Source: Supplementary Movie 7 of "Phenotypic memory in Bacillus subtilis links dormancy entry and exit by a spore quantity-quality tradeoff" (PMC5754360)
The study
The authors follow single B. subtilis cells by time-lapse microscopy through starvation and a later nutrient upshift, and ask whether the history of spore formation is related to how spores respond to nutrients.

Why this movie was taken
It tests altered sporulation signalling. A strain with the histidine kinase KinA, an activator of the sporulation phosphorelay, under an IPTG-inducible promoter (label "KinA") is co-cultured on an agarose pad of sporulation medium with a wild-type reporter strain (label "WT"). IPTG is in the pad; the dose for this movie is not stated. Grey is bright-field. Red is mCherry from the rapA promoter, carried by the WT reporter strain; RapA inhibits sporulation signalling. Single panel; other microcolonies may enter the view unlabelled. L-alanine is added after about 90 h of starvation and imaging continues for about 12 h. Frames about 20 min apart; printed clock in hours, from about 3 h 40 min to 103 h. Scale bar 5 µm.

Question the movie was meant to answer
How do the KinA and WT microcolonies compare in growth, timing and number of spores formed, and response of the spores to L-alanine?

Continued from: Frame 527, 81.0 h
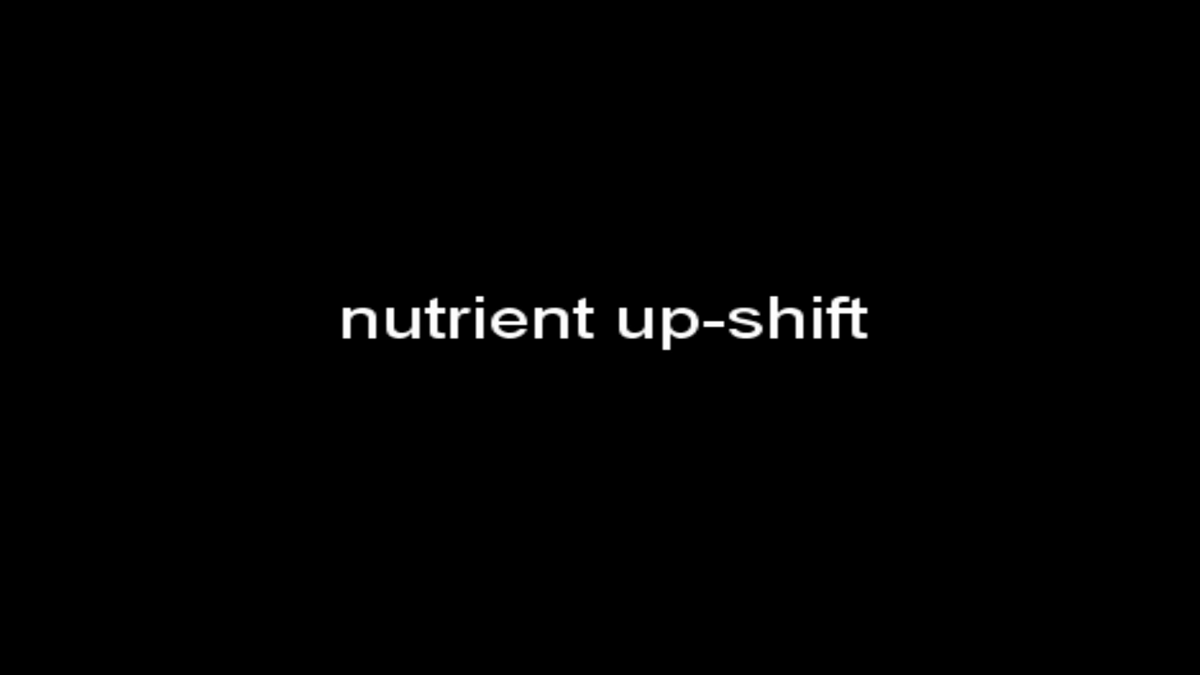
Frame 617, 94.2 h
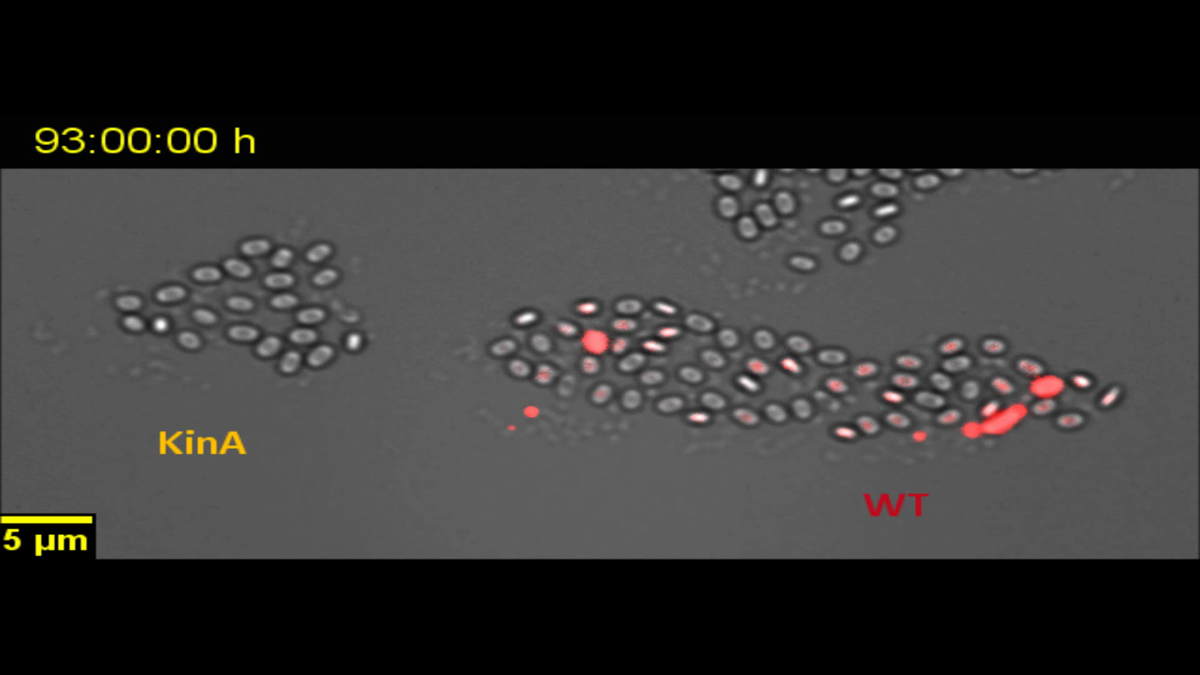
L-alanine has triggered germination in all three colonies, and the response differs with spore history. By 93:00, about two hours after the last pre-upshift image, all but two of the KinA colony's 22 spores have lost refractility. Defocus cannot explain this, because spores that stayed bright are sharp in the same frame. The spores have probably released dipicolinic acid, degraded cortex and rehydrated their cores after GerA activation.

WT is mixed: most untinted spores are grey, whereas about fourteen of its roughly 55 remain bright, and most of these carry mCherry and so were made late. Many tinted spores have nevertheless germinated and still hold label inside, supporting its location in the spore. Late, rapA-expressing spores may therefore germinate more slowly or less often, perhaps through fewer receptors, but age and tint are entangled here.

No spore has elongated into a rod, so outgrowth is not yet visible. The last strongly mCherry-positive cells show no obvious growth.

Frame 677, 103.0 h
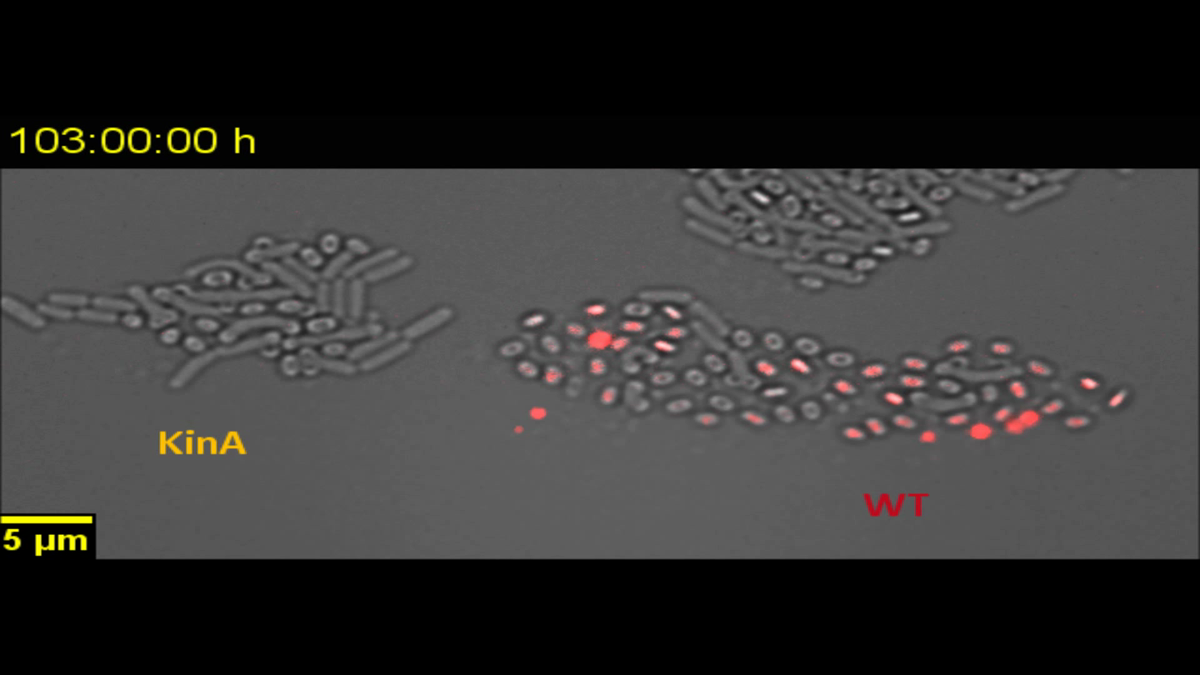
The earliest spores of both strains now return to growth, while the rest stop after germination or stay dormant. The last two bright KinA spores darken by 96:20, so the whole colony germinates. Some KinA spores lengthen by about 96-97 h, the first has left its coat by 97:40, six to seven hours after the last pre-alanine image, and by 103:00 about nine of the 22 have become rods, several already divided, beside ring-like spores or emptied coats. The unlabelled colony does the same, supporting its KinA identity.

In WT about five of some 55 spores grow out, all untinted: one escapes its coat by 98:20, the others mostly after about 101:00. About eight or nine WT spores remain refractile. Traced back, the WT spores that grow out are the first four to become refractile, at 11-12 h, plus one from about 13-14 h. The nine KinA spores also date from before about 14 h, and essentially none made later grows out in either colony. Among spores that early, roughly nine of twelve KinA and five of seven WT revive, so KinA's advantage here comes largely from having more early spores. Early spores elsewhere revive better on L-alanine, partly through alanine dehydrogenase carried into the spore (PMC7784978); this movie does not measure that enzyme.

The last vegetative rapA-expressing cells do not resume growth: a rounded one vanishes between 94:40 and 95:00, and a rod collapses into fragments around 102:00, probably by lysis.

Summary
Starving *B. subtilis* cells feed phosphate through a relay to Spo0A, and enough Spo0A~P commits a cell to making a dormant spore. RapA drains that relay. Both lineages grew fast until about 10 h; KinA then stopped by about 11 h, while WT still expanded slowly. KinA-induced cells formed refractile forespores from about 9 h to about 21 h in a small colony, and lost most cells without spores by about 27 h. WT sporulated in two waves: about 25 spores between 11 and 21 h, mainly in rapA-dim cells, then nearly thirty more between about 23 and 46 h, inside rapA-bright cells, which left them mCherry-tinted. Other rapA-expressing cells kept dividing slowly, the last clear case at about 41–44 h, or disappeared, probably by lysis. By 71 h spores dominated both colonies. After L-alanine, most spores had lost refractility by 93 h, as expected when GerA triggers core rehydration, but about fourteen WT spores stayed bright. KinA spores began lengthening at about 96–97 h and escaped their coats from 97:40. About nine of 22 KinA spores grew out, against about five of some 55 in WT.

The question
The movie answers this well for these colonies. KinA cells grew less, began sporulating about two hours earlier (9 against 11 h), finished far sooner (about 21 against about 46 h) and made fewer spores: 22 against about 55. After L-alanine all KinA spores lost refractility and about two fifths became rods by 103:00. WT spores germinated less completely and about one in ten grew out. The unlabelled colony, probably KinA, agrees. A related co-culture study found the same trade of spore number for revival on L-alanine (PMC7784978). The cause is not settled by this movie alone: there is one labelled colony per strain, no uninduced control and an unstated IPTG dose.

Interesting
1. Spore birth time predicted revival better than strain. Nearly all spores that grew out had become refractile by about 14 h, roughly nine of twelve such KinA spores and five of seven in WT, while essentially none of the nearly sixty later ones did. KinA may therefore help mainly by making more of its spores early, when cells could still pack in resources such as alanine dehydrogenase. The pattern is clear but numbers are small, and the enzyme is a guess here. Test with an *ald* reporter, altered Ald levels, and KinA induced late.

2. RapA-expressing cells sporulated after a pause of two to three hours and made about half the WT spores, yet no mCherry-tinted spore visibly grew out. RapA may delay sporulation and so leave poorer spores, or rapA may only mark late-committing cells. I am confident of the late tinted spores, less so of a role for RapA. Test *rapA* deletion and timed induction.

3. A rapA-expressing minority divided beside dying cells, then mostly sporulated or vanished abruptly; one late sporangium lost its refractile forespore before release. Survivors may feed on lysed neighbours before dying by autolysis or prophage induction. The growth is clear, while the food source and cause of death are unknown. Test with isolated cells, permeability dyes, and autolysin or prophage mutants.

